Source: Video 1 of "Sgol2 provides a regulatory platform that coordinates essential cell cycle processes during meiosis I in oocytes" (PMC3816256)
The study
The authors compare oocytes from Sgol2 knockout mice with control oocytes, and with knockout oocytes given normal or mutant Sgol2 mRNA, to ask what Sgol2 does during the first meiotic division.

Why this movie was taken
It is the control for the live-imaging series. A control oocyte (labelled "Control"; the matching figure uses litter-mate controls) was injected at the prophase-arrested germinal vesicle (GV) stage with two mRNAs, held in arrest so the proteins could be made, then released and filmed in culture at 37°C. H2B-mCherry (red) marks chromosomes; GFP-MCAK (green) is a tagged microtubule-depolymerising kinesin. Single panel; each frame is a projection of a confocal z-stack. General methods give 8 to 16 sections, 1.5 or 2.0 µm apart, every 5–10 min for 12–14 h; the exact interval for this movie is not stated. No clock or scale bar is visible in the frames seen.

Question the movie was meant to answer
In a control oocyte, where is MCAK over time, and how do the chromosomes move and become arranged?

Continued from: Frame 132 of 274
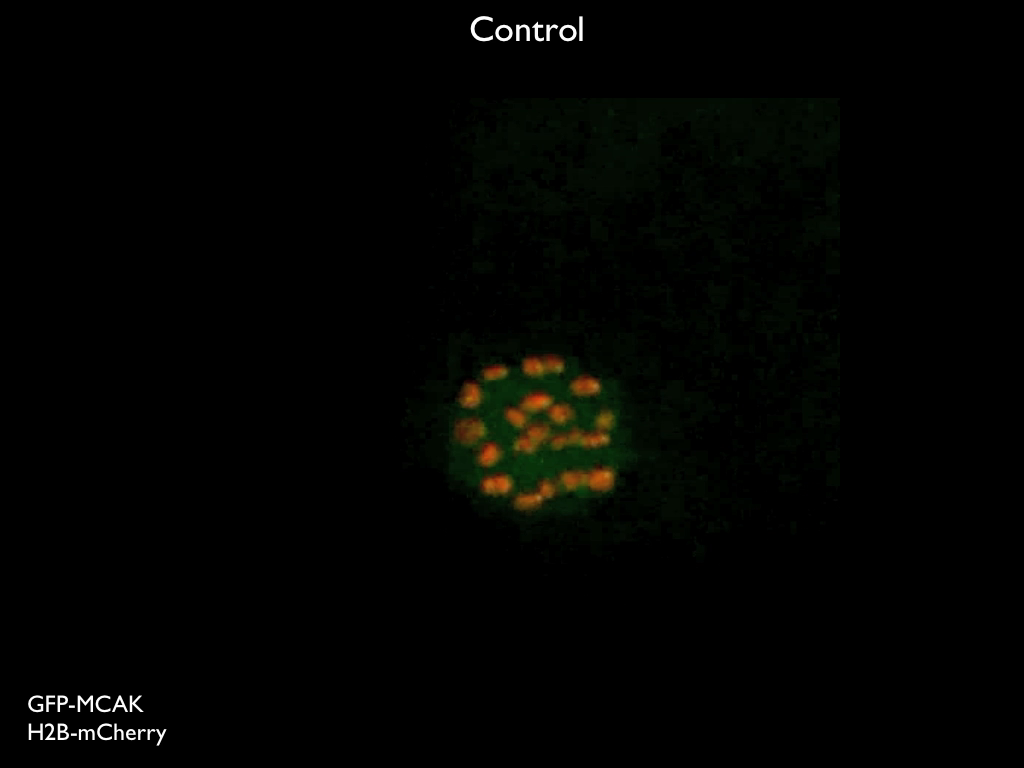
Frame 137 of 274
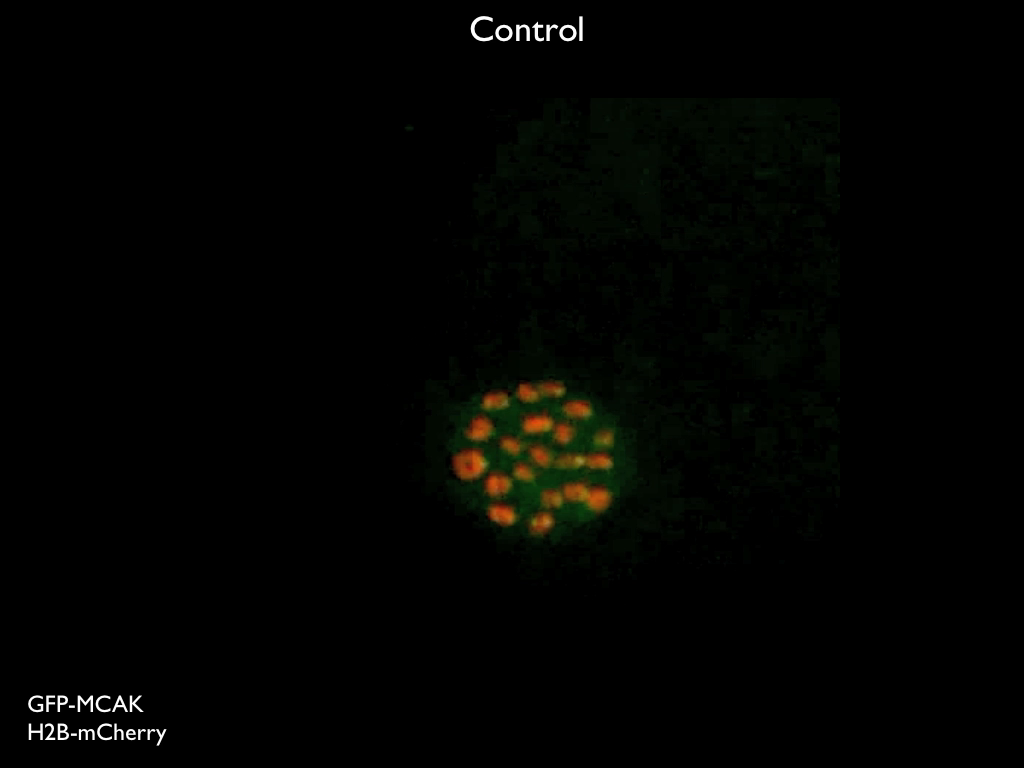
The oocyte holds its bivalents in the same filled-disc arrangement, with about 20 bodies still countable, so there is no sign of homologues separating. The array shifts and turns slightly as a unit: left-side bivalents travel further than right-side ones, while upper and lower ones slide in opposite directions. This suggests that a shared microtubule mass carries them, although rotation of the whole oocyte would look similar.

Local adjustment continues. Two touching inner bivalents part, and the lower-rim bivalent separates again from the lower-right chain, so its earlier approach was not lasting. The left-rim bivalent is now clearly hollow, strengthening the case for homologues joined by two crossovers. Several others look rounder, weakening the earlier idea of sustained tension along one common direction in the image plane.

GFP-MCAK remains diffuse between bivalents, but compact points sit at the edges or ends of several, most clearly on the inner right-hand one. This fits MCAK at centromeres, still unproven without a centromere marker.

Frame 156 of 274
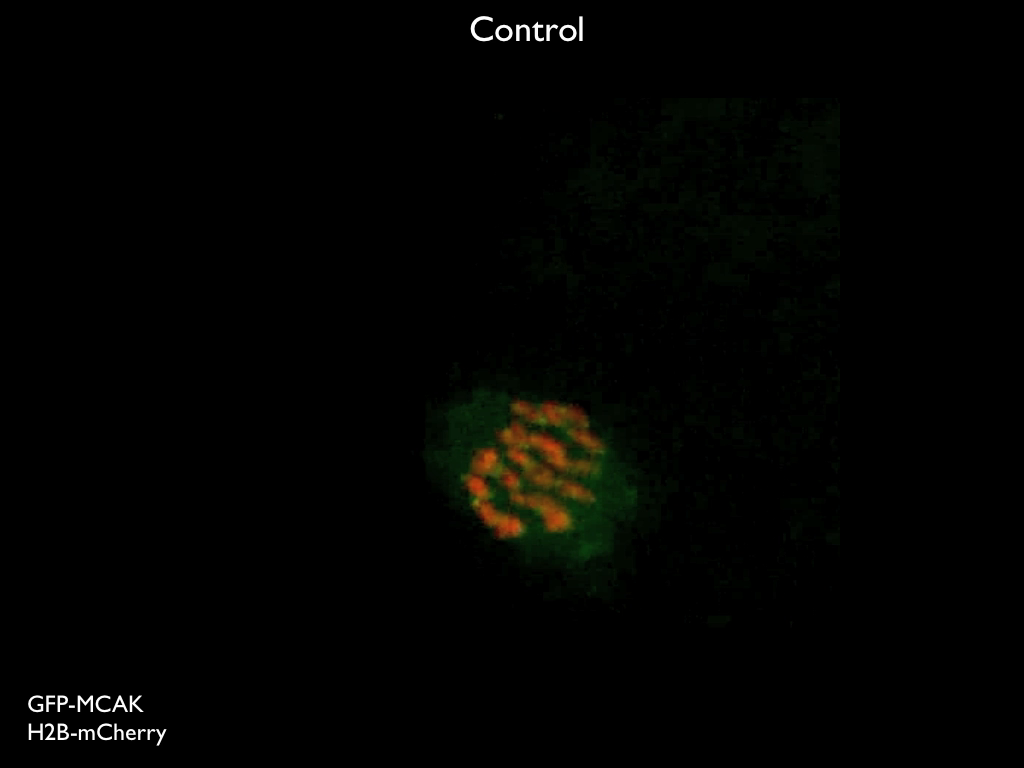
The oocyte's spindle is becoming recognisably two-sided, with the bivalents between its halves. GFP-MCAK now extends well beyond the chromosomes on two opposite sides, forming lobes that were not evident before. They appear early in the interval and persist, while the bivalents draw into a tighter, still broad group. Tilting of an already bipolar spindle toward the image plane could contribute as much as spindle elongation.

Many bivalents lengthen roughly along the line joining the lobes, round up partly, then lengthen again. This revives the tension idea I weakened in the last note: homologues are probably being pulled toward opposite poles while crossovers and arm cohesin hold them together, though the relapse fits wobbling or unstable attachments. No homologues visibly separate, and no tight plate has formed.

A brighter MCAK patch in one lobe may mark a polar microtubule-organising centre. MCAK points recur at some bivalent ends facing the lobes, where stretched bivalents should carry their centromeres, strengthening the case for centromeric MCAK.

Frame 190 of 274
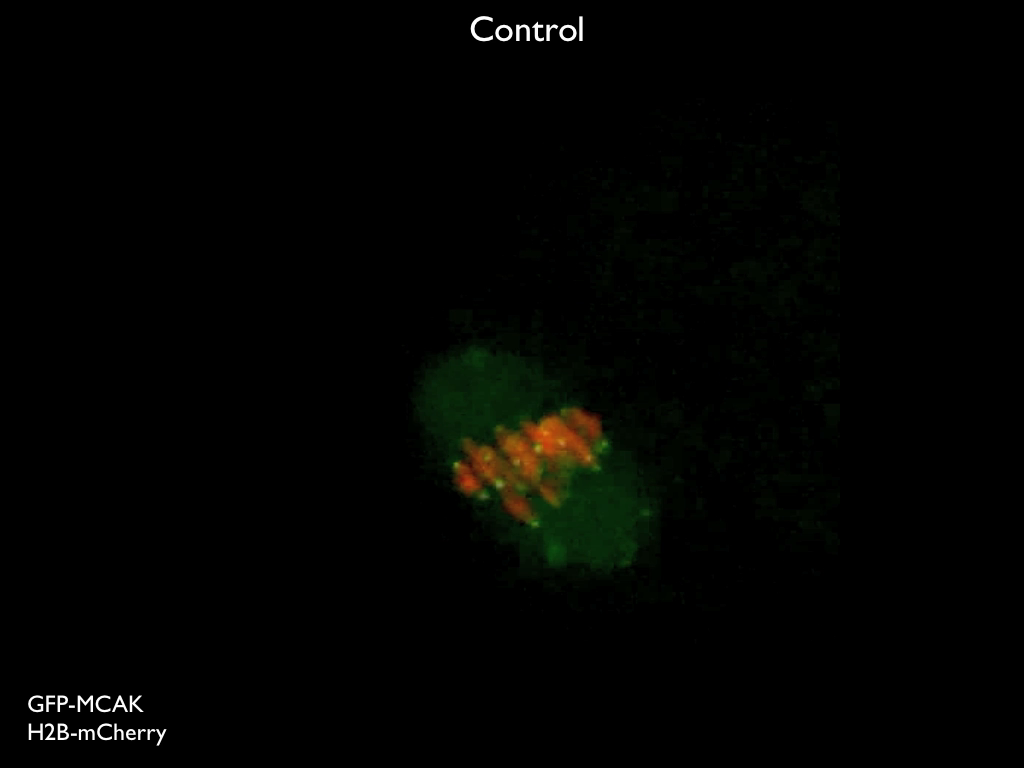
The oocyte now has a clearly bipolar spindle, with its bivalents gathered into a loose band across the middle. The two-sided look first weakens as bivalents spread apart; then the MCAK-rich lobes grow steadily and the bivalents close up between them, most clearly late in the interval. Balanced pulling on homologues probably drives this congression, but the spindle tilting into side view would also turn a disc into a band. Several bivalents lie along the spindle axis, as expected under tension, while a few trail toward the lower lobe, so alignment is incomplete and no homologues have separated.

Bright GFP-MCAK points now mark many bivalent ends, on both pole-facing sides. Mouse centromeres lie near chromosome ends, so centromeric MCAK is now the best reading, well placed to release faulty attachments. Points over the middle may be centromeres seen in projection. MCAK also fills the lobes, with small foci near the lower pole that may be microtubule-organising centres.

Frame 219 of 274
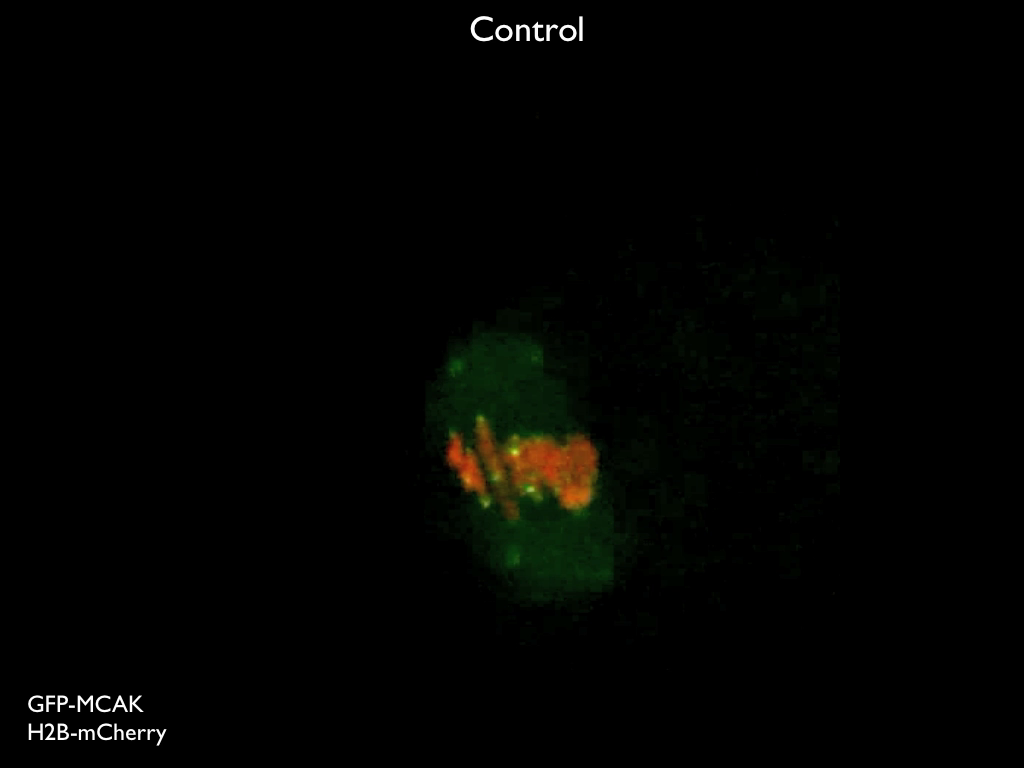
The oocyte has most of its bivalents bi-oriented in a metaphase I-like band, stretched but not yet divided. Early in the interval many become long parallel rods along the spindle axis. This is the expected effect of homologues being pulled toward opposite poles while crossovers and arm cohesin still hold them together, and its persistence supports sustained tension. The bivalents trailing toward the lower lobe are largely drawn in, and the band is most even shortly before the end. Two long bivalents on the left then stand apart again while the others look fused into a block, so alignment is still adjusting. No homologues visibly separate. The spindle has stopped lengthening, as expected for a metaphase steady state, while its axis turns by roughly 20 degrees, through spindle or whole-oocyte rotation.

GFP-MCAK points keep marking bivalent ends facing both lobes, about as numerous at the end as before and brighter than when the spindle first became bipolar, strengthening the centromeric reading. MCAK foci persist in both lobes, probably at microtubule-organising centres; the lower one lies inside the lobe, so not all have gathered at the pole's edge.

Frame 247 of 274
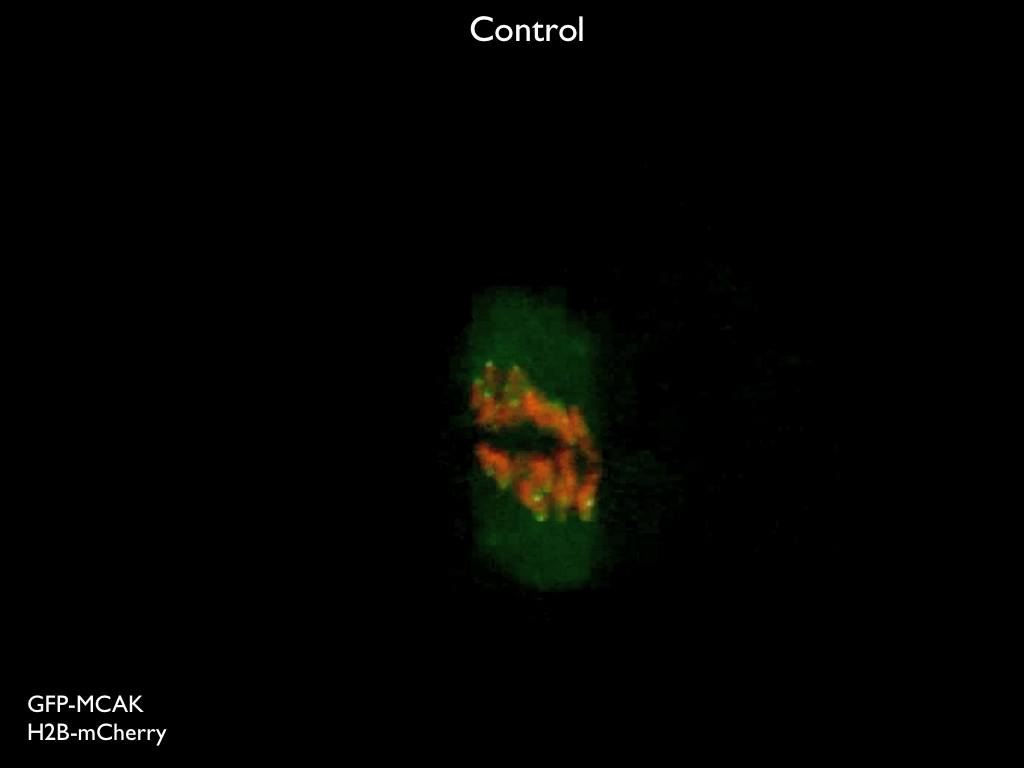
The oocyte has entered anaphase I: homologues are moving apart toward opposite poles. The long bivalents on the left first rejoin the others, and a right-hand body sags toward the lower lobe before returning, leaving an even, tilted band. At the very end of the interval, the band splits abruptly into two groups between one acquisition and the next. Such near-synchronous release after long alignment fits APC/C activating separase, which cuts arm cohesin and lets crossovers resolve, though neither is labelled. The groups still meet at the right edge, perhaps through trailing arms or late-separating homologues, or only by overlap in projection.

GFP-MCAK points lie mainly at pole-facing ends, with H2B-mCherry trailing behind, as expected if centromeres lead. They are as numerous as before the split, which strongly supports MCAK still being at centromeres when anaphase begins. MCAK still fills both spindle halves but is faint in the gap; the polar foci are no longer distinct. The spindle is slightly longer, perhaps from early elongation, though it has also turned.

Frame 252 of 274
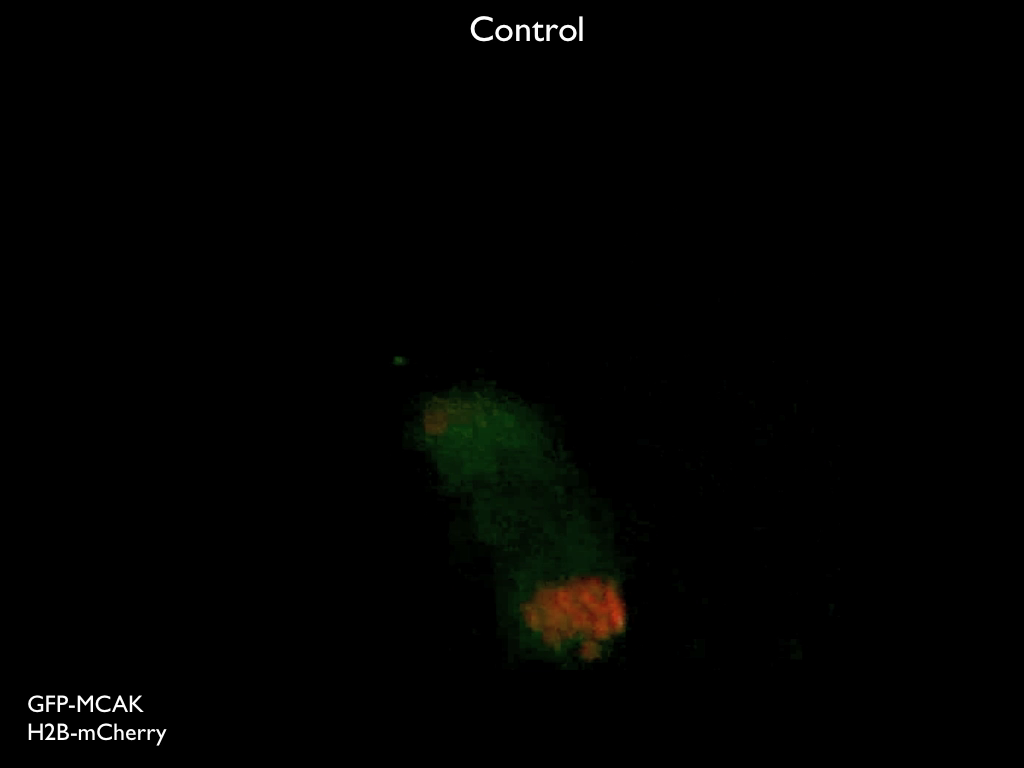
The oocyte has carried its homologues to opposite ends of the spindle, so anaphase I is largely complete one acquisition after the band first split. No H2B-mCherry strand remains between the sets, so the contact at the right edge was probably late-separating arms or projection overlap, not a lasting bridge. The MCAK-rich lobes that lay beyond the chromosomes are mostly gone, while the spindle's projected length has changed little. Much of the separation is therefore probably poleward movement on shortening kinetochore fibres, although spindle tilt could hide elongation.

The lower set is compact, with one body protruding poleward. The upper set shows only a small, faint patch. Homologues should divide equally, so most of it has probably left the imaged depth, perhaps with the spindle end nearing the cortex; polar body formation cannot be judged without a membrane marker.

GFP-MCAK has largely lost its bright centromeric points, from about 20 to almost none. Spindle MCAK dims by only about a fifth, so the oocyte has probably released MCAK from its centromeres during anaphase, although crowding in the compact set could hide some. MCAK faintly fills the space between the sets, probably on midzone microtubules. An isolated MCAK speck beyond the upper end has uncertain identity.

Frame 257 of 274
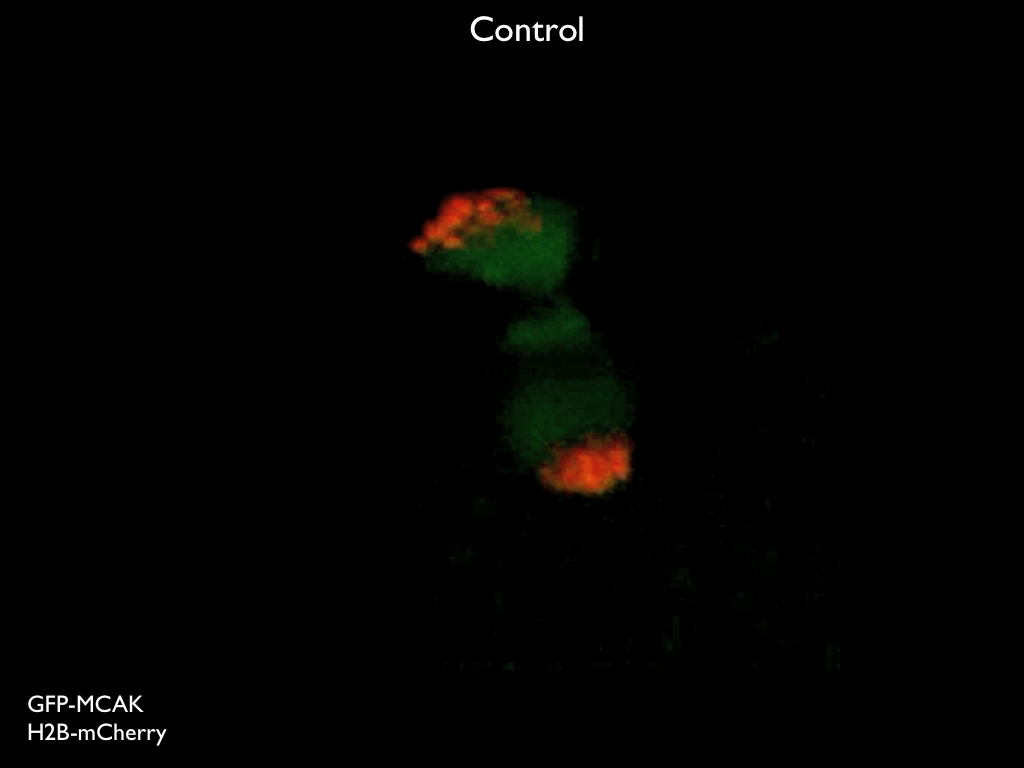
The oocyte now appears to be pinching its spindle between two fully separated chromosome sets, as expected when a polar body forms. The MCAK-filled spindle narrows to a thin waist, about a tenth of its widest part and nearer the upper set, so the upper side is probably the future polar body. The cleavage furrow would squeeze midzone microtubules here, as other work describes for late anaphase (PMC6168559), though without a membrane marker a twisted or tilted spindle could look similar.

The upper set is now large and bright, confirming that most of it was hidden or out of depth before, not missing. It forms a curved cap of partly distinct bodies, probably paired sister chromatids, while the lower set stays compact. The sets are only slightly further apart, so most poleward movement was already complete.

GFP-MCAK lies mainly on the inner sides of both sets. Centromeric points are still missing although chromosomes and spindle are bright again, so dimming does not explain their absence and release from centromeres is the better reading. A short, bright MCAK band has formed just below the waist, with a darker gap between it and the lower pool. MCAK may be concentrating on the central midzone, where a midbody would form, and be sparse beside it.

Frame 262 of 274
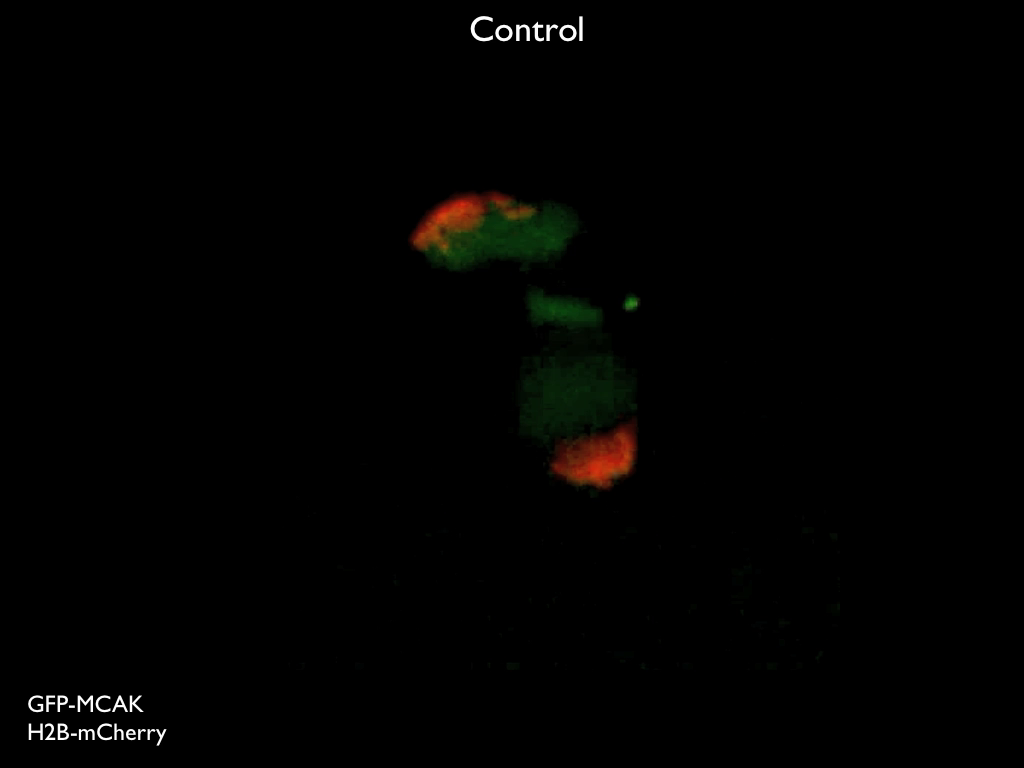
The oocyte is finishing the first division, with the stage now resembling telophase I. The two chromosome sets hold their separation rather than moving further apart, while their bodies merge into smoother, more compact masses: a cap in the presumed polar body and a cup-shaped set on the oocyte side. Other work shows mouse oocyte chromosomes aggregating into condensed clusters by the end of anaphase (PMC6168559), though softer focus could also blur them.

The spindle is probably being cut into two halves. The upper MCAK pool flattens against its chromosomes and loses its link through the waist, as expected if the furrow tightens. The short MCAK band persists and now stands between two dark gaps, one on each side, making the pattern less likely to be a momentary encoding artefact. It probably marks the midzone core or forming midbody, with the division site at or beside it, but a membrane marker would be needed to show this.

Centromeric MCAK points remain absent, in line with release from centromeres during anaphase. A bright MCAK speck appears beside the midzone, away from chromosomes; it could be a displaced microtubule-organising centre or an aggregate.

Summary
The oocyte builds a spindle without centrioles, attaches 20 bivalents to it, and separates homologues once arm cohesin is cut. Times are frame numbers; each image is held for about five frames, so the movie holds only about 54 acquisitions. An interval near 10 minutes would put bipolarity about 4 h and anaphase about 7–8 h after envelope breakdown, close to the 3–4 h and 7–9 h known for mouse oocytes (PMC6168559). Chromatin forms a compact territory at frame 17, with an MCAK focus beside it, and contracts by 22. By 55 it has broken into separate bivalents, so envelope breakdown probably came in between, and MCAK pools have merged into a shared domain. By 79 most bivalents ring this domain; by 123 the ring has become a filled disc of about 20 bodies. Two MCAK lobes appear by 142, and by 190 the spindle is clearly bipolar. Its projected length grows by about 40% from 137 to 195, then stays nearly constant while bivalents remain stretched along its axis, probably pulled by their kinetochores while cohesin holds the homologues together. Homologues separate in one acquisition step at 247 and are far apart at 252. The spindle is pinched by 257, and by 262 its MCAK pools are divided, consistent with polar body formation. Cohesin, separase, envelope and membrane were not labelled.

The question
The movie answers clearly for the chromosomes: scattered (frame 55), belt (79–89), filled disc (123–137), loose band (190), stretched metaphase-like alignment (219), then two separated sets (252–262). Spindle tilt may contribute to the ring and band shapes.

It answers largely for MCAK. MCAK first lies beside the chromatin (17–22), then fills the spindle from 55 onward. Weak points on bivalents at 132 become distinct at about 137–147, mark pole-facing ends by 190–219, and lead the separating homologues at 247. Centromeric MCAK is therefore strongly supported, and the companion movies agree: Sgol2 knockout oocytes lack such an array of points and Sgol2 mRNA restores it. It is not proven without a centromere marker. The points vanish between 247 and 252 and stay absent at 257 when the image is bright again, so MCAK probably leaves centromeres during anaphase, ending in the spindle halves and a midzone band. Its first arrival cannot be dated in such dim frames. One control oocyte alone cannot show what depends on Sgol2.

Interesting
1. Bivalents form a belt, then some move inward before alignment (79–123). The belt may expose kinetochores to microtubules before stable bi-orientation; in other mouse oocytes bivalents in the inner equator stretch first (PMC12457643). I am moderately sure of the rearrangement but less sure of its cause, since tilt could mimic it. Three-dimensional tracking with labelled kinetochores and poles, with and without chromokinesin Kid, would test this.

2. MCAK foci lie beside the chromatin early (17–22) and in both spindle lobes later (190–219). MCAK may sit at microtubule-organising centres and tune microtubule length there. I am moderately sure; aggregates remain possible, and the knockout movie has a round MCAK body that never joins its spindle, unlike the pool here. Co-imaging pericentrin or Cep192, and staining endogenous MCAK, would separate these.

3. MCAK leaves the centromeres in one step as anaphase proceeds and appears in a short midzone band bordered by dark gaps (252–262). The Sgol2-rescued oocyte does both, then regains its points after the polar body forms; the knockout shows the band too. Release may let kinetochores keep their microtubules, or may simply follow Cdk1 inactivation and loss of Sgol2 at anaphase. I am fairly sure of the loss, less sure of its cause. Imaging MCAK with Sgol2, a centromere marker, PRC1 and a membrane marker, with and without forced Cdk1 activity, would tell.

